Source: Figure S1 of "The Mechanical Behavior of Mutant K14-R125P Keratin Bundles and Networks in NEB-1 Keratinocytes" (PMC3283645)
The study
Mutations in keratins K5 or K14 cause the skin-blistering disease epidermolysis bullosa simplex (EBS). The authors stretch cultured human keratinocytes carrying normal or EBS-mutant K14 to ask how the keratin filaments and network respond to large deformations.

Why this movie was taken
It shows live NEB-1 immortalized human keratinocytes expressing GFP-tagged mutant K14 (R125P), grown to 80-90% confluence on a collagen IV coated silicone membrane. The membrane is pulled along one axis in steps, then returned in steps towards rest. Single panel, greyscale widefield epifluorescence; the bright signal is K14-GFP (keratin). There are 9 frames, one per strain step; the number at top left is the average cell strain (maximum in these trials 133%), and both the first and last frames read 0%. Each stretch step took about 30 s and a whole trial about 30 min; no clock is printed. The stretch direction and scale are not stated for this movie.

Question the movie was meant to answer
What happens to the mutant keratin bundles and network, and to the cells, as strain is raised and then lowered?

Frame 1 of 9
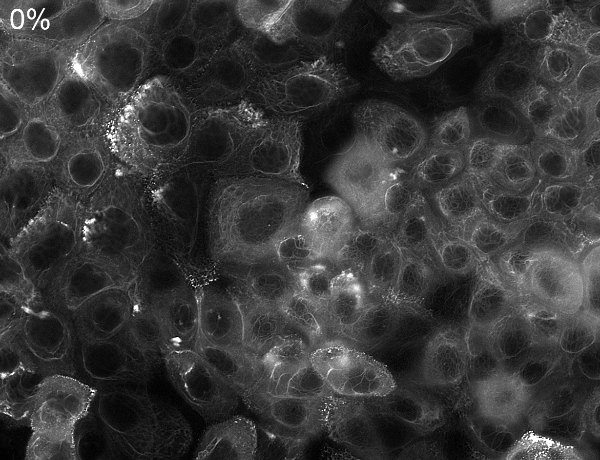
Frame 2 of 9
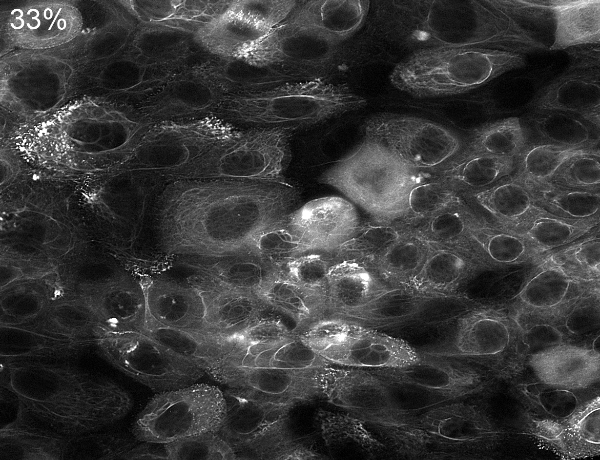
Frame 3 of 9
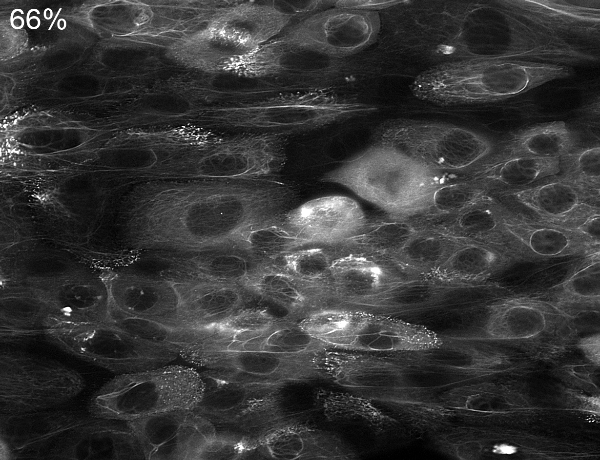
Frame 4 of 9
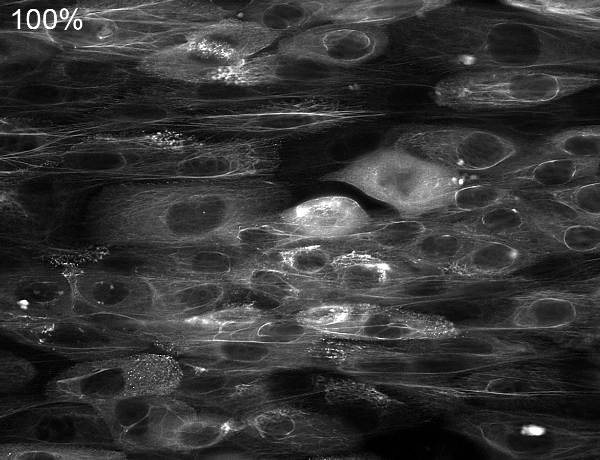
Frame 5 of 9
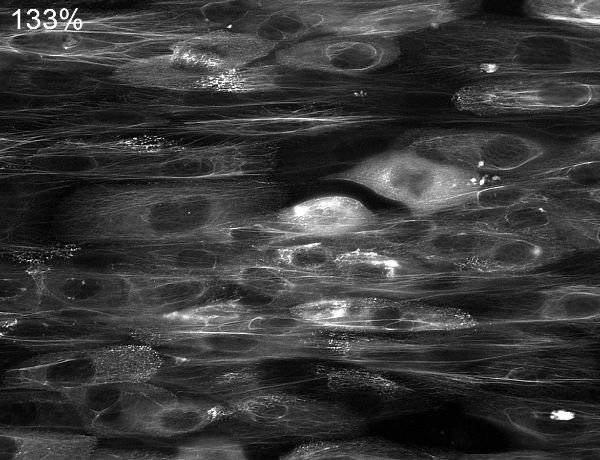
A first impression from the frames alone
Round keratin granules give way to thick, wavy bundles within one stretch cycle. Seen: at 0-66% on the way up, one side of this cell is packed with discrete round K14-R125P granules among faint filaments. The cell leaves view at 100-133%. When it returns at 66% on release, thick continuous wavy strands fill that side, and at 33% and 0% few round granules remain. The nuclear cage is recognisable throughout, so it is the same cell. Known: R125P particles turn over within minutes in unstretched cells. Inference: granules may have been incorporated into filaments, load may have drawn strands out of them, or existing bundles may have thickened and hidden them. Mutant aggregates are usually treated as inert or harmful, so a load-linked return to the filament pool would be notable. The transition itself was out of view, and ordinary turnover over about 30 min could explain it.

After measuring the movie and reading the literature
Mutant keratin specks become strands during stretch cycle
In one cell carrying a skin-blistering keratin mutation, most of a patch of round keratin specks is replaced by thick wavy strands after a roughly half-hour stretch and release; other specked patches in the movie change less or not at all, and no unstretched cells were filmed to show whether stretch is the cause.

Keratin carrying the R125P mutation often gathers in round granules near the cell edge. The finding says that one granule-rich cell returns from a stretch cycle with thick wavy strands instead.

What cannot be tested comes first. The movie has no unstretched cells, no depth and no way to follow molecules, so neither the role of load nor transfer from granule to strand can be shown.

What is seen holds for one cell. It is recognised by its nuclear cage. Dots fill its left side in frames 1-3, branching strands in frames 7-9. The share of bright peaks that are round falls from 50/146 to 22/141. At single equal strains only the 66% pair is distinct; 33% and 0% each give p=0.10. Blurring some early frames lowers the score as well, so the connected strands in sharp frames matter more than the number. Part of this cell remains visible at 100%, but not its granular side.

I then scored the other granule patches. With two misplaced boxes dropped, round share falls in 9 of 11 patches at 66% and rises in 2; only the target is significant alone. Over all usable frames one further patch, which stays in view, falls clearly, from dots to aligned and then linked strands. Another cell is unchanged (48/119 to 51/124), and a corner cell still has dots at the end. There may be a mild general drift, but a clear switch is confined to very few cells.

Two known processes may suffice. In resting cells R125P particles are processed or incorporated into filaments within minutes, and related granules live about 18-26 minutes. Wild-type cells of this line show more bundling and waviness after a stretch of this size. In the target, bundles also strengthened away from the granules. The net loss is not readily explained by steady turnover, so a load-driven shift remains possible, at about 15%. Hidden or out-of-plane granules are about as likely.

The source paper reports network survival and buckling, and says no aggregates developed; it does not discuss loss of existing granules. Its fixed patient-line cells still show dots after stretch. Nothing I found describes this replacement during stretch; earlier fast cyclic stretch gave the opposite, as summarised in the paper.

The deciding test is photoconversion with depth stacks in many stretched and time-matched unstretched cells. For now it is a new case of known keratin behaviour, in one cell, of modest interest.

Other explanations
(a) Load shifts mutant keratin from granules to filaments: about 15%. For: target net loss with strand gain, p2 change appearing at high strain, 9 of 11 patches falling at equal strain. Against: 10 of 11 not individually significant, 2 of 11 rising, 'keep' cell unchanged over all frames (48/119 v 51/124); no unstretched control; target's granular side unseen in frames 4-6.
(b) Granules remain, hidden among brighter bundles or out of the single widefield plane: about 15%. For: some round peaks persist (11/54, frame 8); frame 9 is soft at p2 and p3; blur lowers the score in some frames. Against: frames 7-8 are sharp at the target and its dot-filled edge is strand-filled.
(c) Time, medium or handling clears granules regardless of load: about 5%; cannot be excluded. Against: mutant cells took 4 h to recover from osmotic shock.
(d) Display processing (Levels, SmartSharpen): about 2%. Against: the 'keep' patch is unchanged in the same frames; sharpening and gamma do not reproduce the change.
(e) Different cell: about 1%; the cage pattern matches.

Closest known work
Nearest, passages read: PMC7177522: EGFP-K14 R125P particles form at the edge of unstressed cells and within minutes are processed or incorporated into existing filaments. Same: mutation and particle-to-network route. Differs: no stretch, steady state, no net loss.
PMC2390850, passages read: wild-type NEB-1 K14-GFP stretched to 126% show more bundling and waviness on return. Same: method, parent line, bundle outcome. Differs: no mutant, no granules.
PMC7840912, passages read: K14 R125C granules in MCF-7 live about 18-26 min and dissolve. Differs: no stretch.
PMC8714116, passages read: R125P aggregates actively removed, reversible. Differs: no stretch.
PMC13558057, passages read: sustained stretch slowly bundles normal keratin, unevenly between cells.
Russell et al. 2004: not opened, known only through; fast cyclic stretch gave aggregates, the opposite direction.
Left as new: in 1 cell, net replacement of existing mutant granules by bundles across a single slow stretch cycle. My searches found no paper describing this.

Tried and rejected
Object length of thresholded regions did not separate dots from strands in the real patches. Mean ridge strength of the granular area did not rise (7.8 to 7.3). The wider patch count did not give a second patch that is significant at 66% alone. Boxes p350 and c4edge missed their patch at frame 7 and are excluded; including them would make 11 of 13 falling, which would flatter the claim. Bottom corner cells were viewed only, being partly outside the frame; the bottom-right one still has dots in frame 9, which goes against general clearance. Frame 9 of p2 and p3 was left out for defocus. The elliptical cell's tip kept its dots while its bundles became wavy.

